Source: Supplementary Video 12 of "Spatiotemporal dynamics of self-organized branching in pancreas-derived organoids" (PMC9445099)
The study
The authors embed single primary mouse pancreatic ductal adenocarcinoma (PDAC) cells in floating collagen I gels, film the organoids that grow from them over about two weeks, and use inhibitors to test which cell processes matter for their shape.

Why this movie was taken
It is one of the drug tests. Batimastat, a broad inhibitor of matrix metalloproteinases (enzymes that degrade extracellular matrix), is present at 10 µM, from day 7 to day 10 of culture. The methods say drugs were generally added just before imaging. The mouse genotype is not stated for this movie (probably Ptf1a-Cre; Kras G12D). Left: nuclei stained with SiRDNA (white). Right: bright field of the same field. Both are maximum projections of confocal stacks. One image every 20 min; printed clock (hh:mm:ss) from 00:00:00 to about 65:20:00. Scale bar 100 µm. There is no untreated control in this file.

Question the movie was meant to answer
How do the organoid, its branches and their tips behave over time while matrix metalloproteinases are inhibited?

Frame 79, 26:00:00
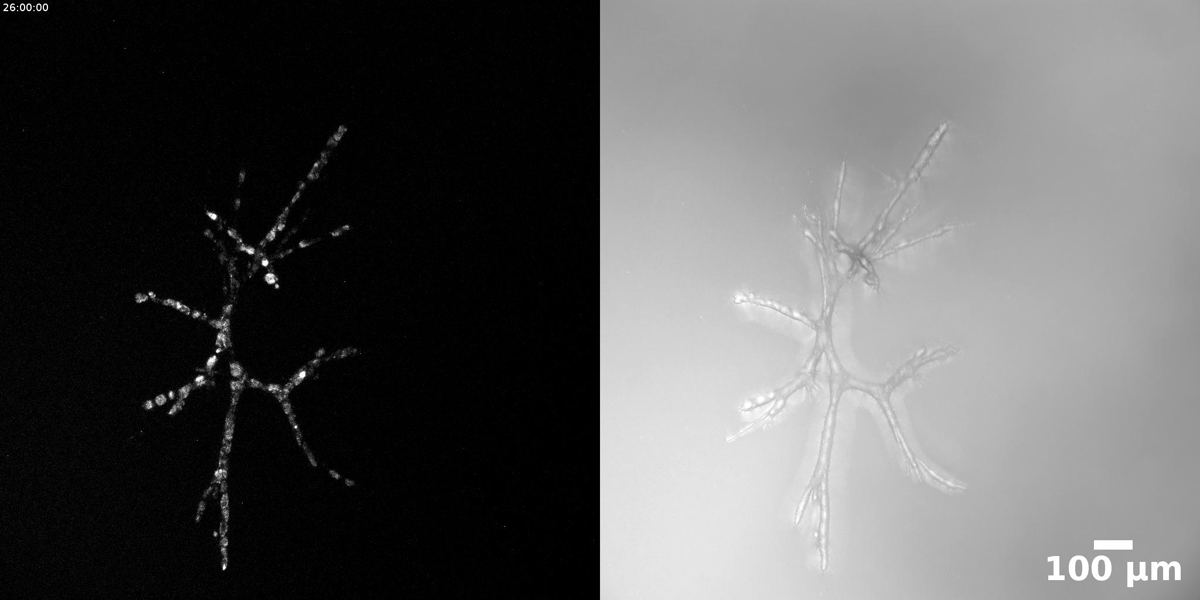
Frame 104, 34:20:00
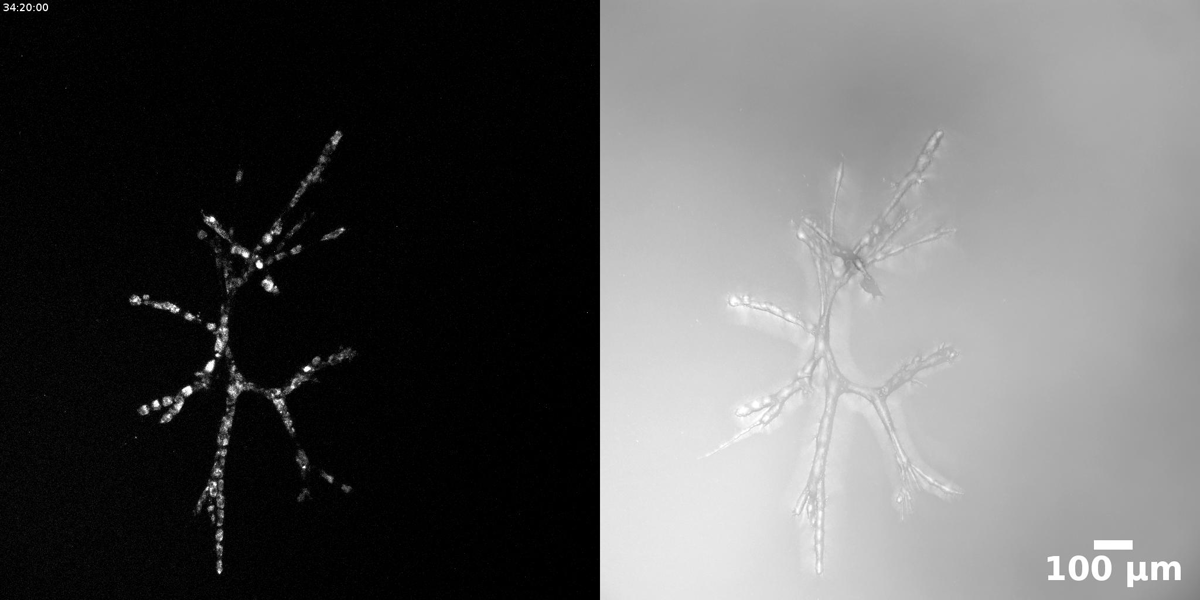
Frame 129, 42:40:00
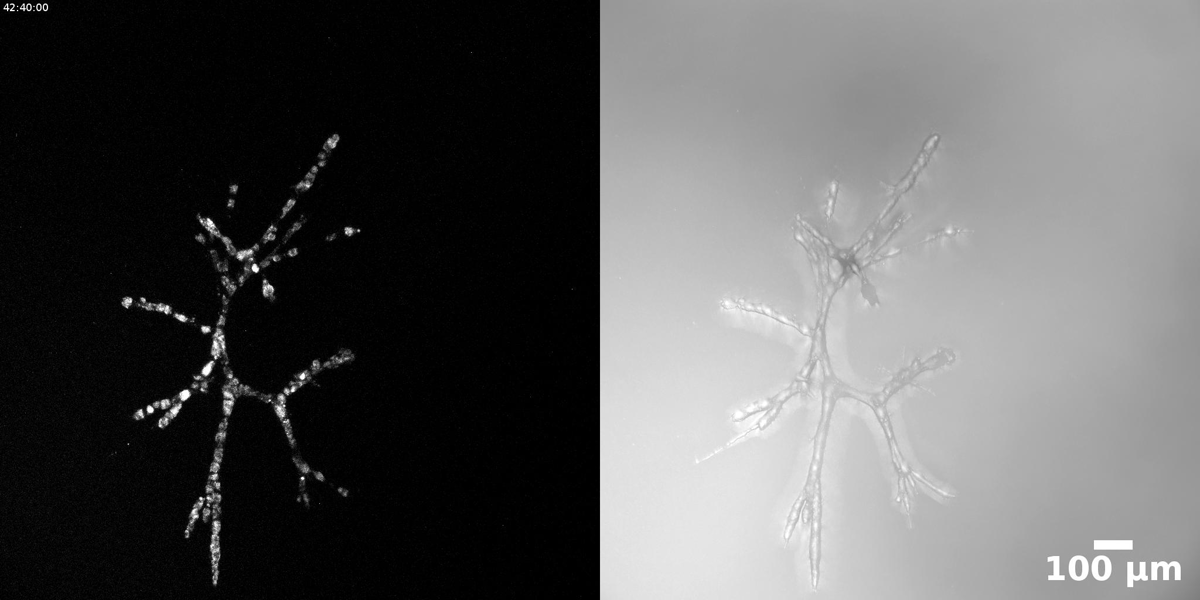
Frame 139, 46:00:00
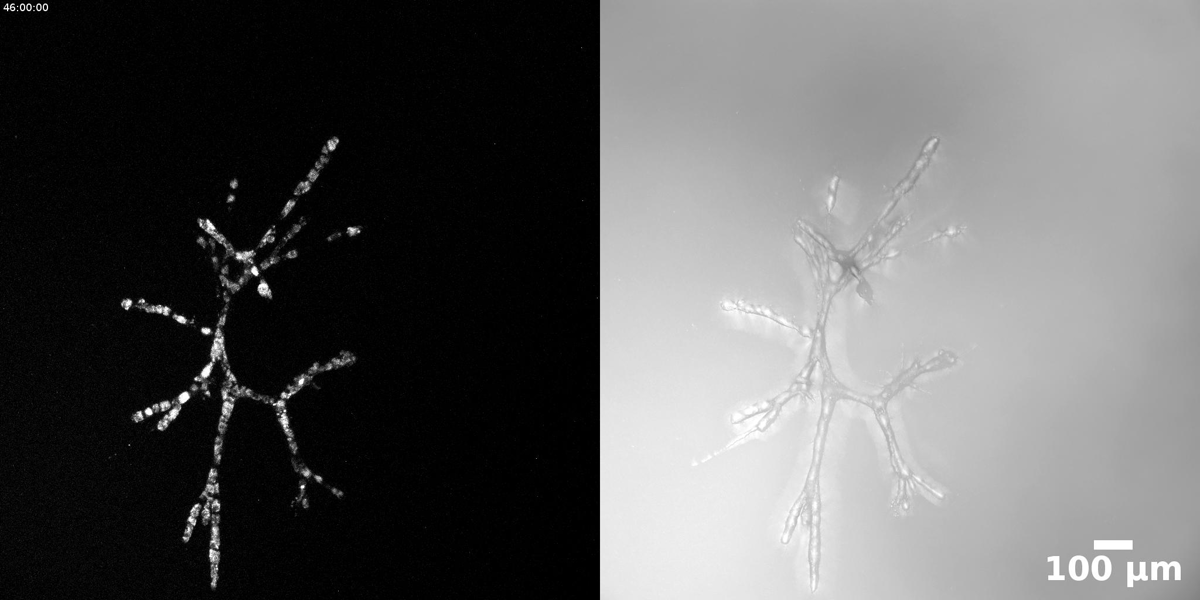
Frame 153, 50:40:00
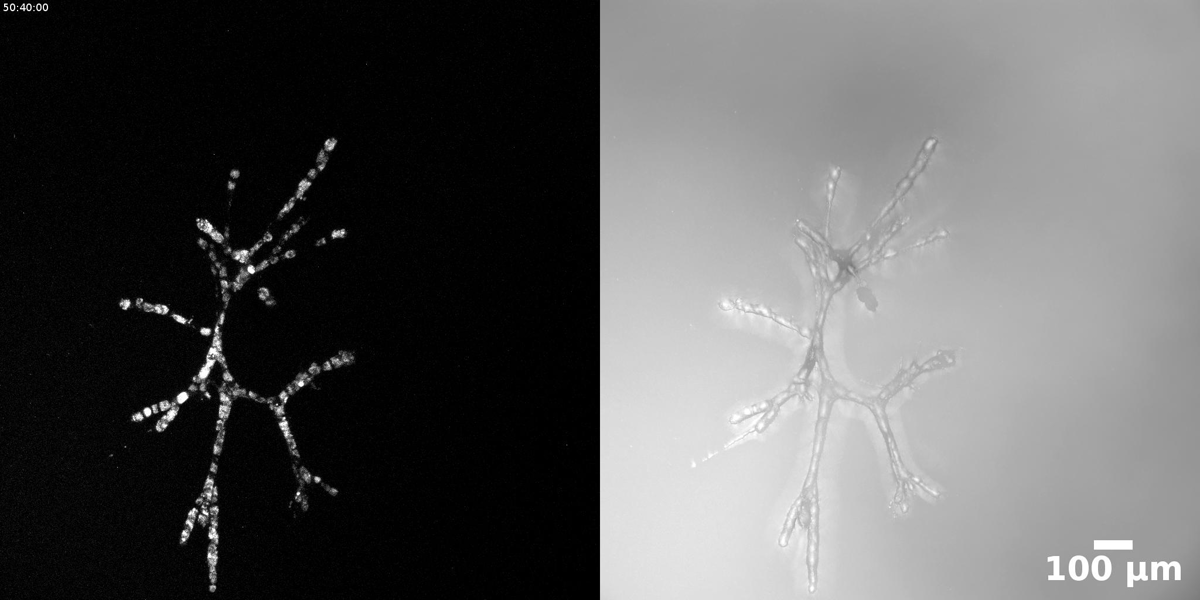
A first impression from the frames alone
Follower cells, not tip cells, open a new arm, and the old tip is then drawn back so the branch becomes a terminal fork. Frames: followers refill the branch to about 50 µm from the nearly stationary tip cells by 26:00, then a nucleus-bearing sprout leaves to the side by 28:00 and reaches about 100 µm. From about 42:40 the tip cell slides back toward the followers, leaving two arms of more similar length. Known: collective invasion is often described as led by tip cells along their track. Inference: a follower can become a leader even under MMP inhibition, perhaps because the route to the tip is blocked or an easier gap exists; this makes a bifurcation without splitting the tip.

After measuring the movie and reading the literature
Rear cells open a new arm beside stalled tip
In one branch of one drug-treated tumour organoid, cells behind two almost stranded front cells sent out their own arm, and the old front, which had already drawn back once, later drew back again and left a fork.

The event is real, but it is one event in one branch of one organoid. Two leading nuclei remain visible on the old arm while a new arm opens behind them. Its first nucleus leaves the far side of the follower cluster at frames 82-84 (27:00-27:40), with followers between it and the leaders. The arm's nuclei reach about 95 µm from the fork by frame 96, slip back to 68 µm, and end at 82 µm. The old arm shortens from 115-125 to 65 µm (fork read by eye). After drift correction the old tip barely moves between frames 79 and 129 and is then drawn back 49-61 µm, depending on the reference used; outward movement of the fork accounts for part of the shortening.

Several measurements go against the first reading. The old tip was already retracting, by 28-46 µm between frames 24 and 79, so its return is not simply a consequence of the sprout. Protrusions from the follower front existed before 26:00: a prong at frames 28-36 and another leaving the old track from frame 60. This meets part of the first reader's refutation test, although no nucleus entered before frame 82. The leading pair also hung on a thread that looks broken at frames 16-28.

My reading, at about 55%, is that the followers, almost cut off from their leaders, formed a new front, went straight on where the old track bends, and made their own arm, while the stranded cells were later pulled in. The order is seen. Detachment as cause, contraction as puller and independence from metalloproteinases are untested: the movie has no cell labelling, collagen signal, inhibitor-activity check or matched control.

The paper reports leader retraction and arrest under batimastat. It assigns branching to the tip, but counts the leading six cells, so this sprout is at most a mild exception; whether a division came first could not be resolved. Fig. 5c shows another branch. Figs S4 and S6f were read in legend or text only.

Of three other movies viewed, none shows the full sequence, but untreated S3 has two sprouts from the stalk behind the tips, so such an origin needs neither the drug nor detachment. The nearest other paper opened found arrested tips with persistent filopodia under marimastat, and branching only by bifurcation. What is left is a single follower-born arm that advanced about 45 µm in under three hours under the inhibitor: a new case of a known kind.

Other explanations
1) Ordinary tip-zone or side branching. For: the paper counts the leading 6 cells as tip (Fig. S5d) and this sprout lies roughly within them; stalk sprouts occur in S3. Against: the first cell is not one of the two leaders. A preceding division was neither seen nor excluded (20-min frames, crowded nuclei). About 35%; overlaps with the main explanation.
2) Follower enters a pre-existing gap or track in the collagen. For: early prong at frames 28-36. Against: no track visible beyond the protrusions before frame 75. Collagen not imaged. About 10% as sole cause.
3) Overlap of another branch in projection. Against: continuous nuclear and bright-field link to the follower front, frames 82-100. Under 5%.
4) Retraction is drift. Against: it persists against two organoid references and against the fork. But the references themselves contract, and fork advance explains part of the shortening. Drift alone under 5%.
5) A batimastat effect. Untestable here: no matched control, one event.

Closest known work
PMC9445099 (source, opened): reports tip retraction and arrest under this drug; not the follower-born arm.
PMC8115695 (opened by keyword), nearest other paper: mammary organoids in collagen; marimastat arrests tip invasion while filopodia and contraction persist and branches thicken; new branches exclusively by bifurcation. What is left as new: one arm that starts behind the leaders, advances under an MMP inhibitor, and ends as a fork.
Abstract only: PMC10300433 (mammary tip bifurcation), PMC11348062 (forward cell flow to an invading front), PMC10903482 (back-and-forth motion in mammary branches).
Leader replacement and lateral sprouting are generally known (background knowledge, no specific paper opened).

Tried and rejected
Automatic centroid tracking merged the two tip nuclei by frame 17; its separations were discarded and detected peaks used. The unfiltered outermost-peak series is noisy (plateau SD 21 and 11 µm, from false picks), so filtered values and visually checked peaks are used. Drift differs between regions by up to about 12 px (core against trunk base), so both references are given. A persistent very bright dot near the fork was considered as a mitosis; more likely condensed or dead material, not used. Splicing rejected.

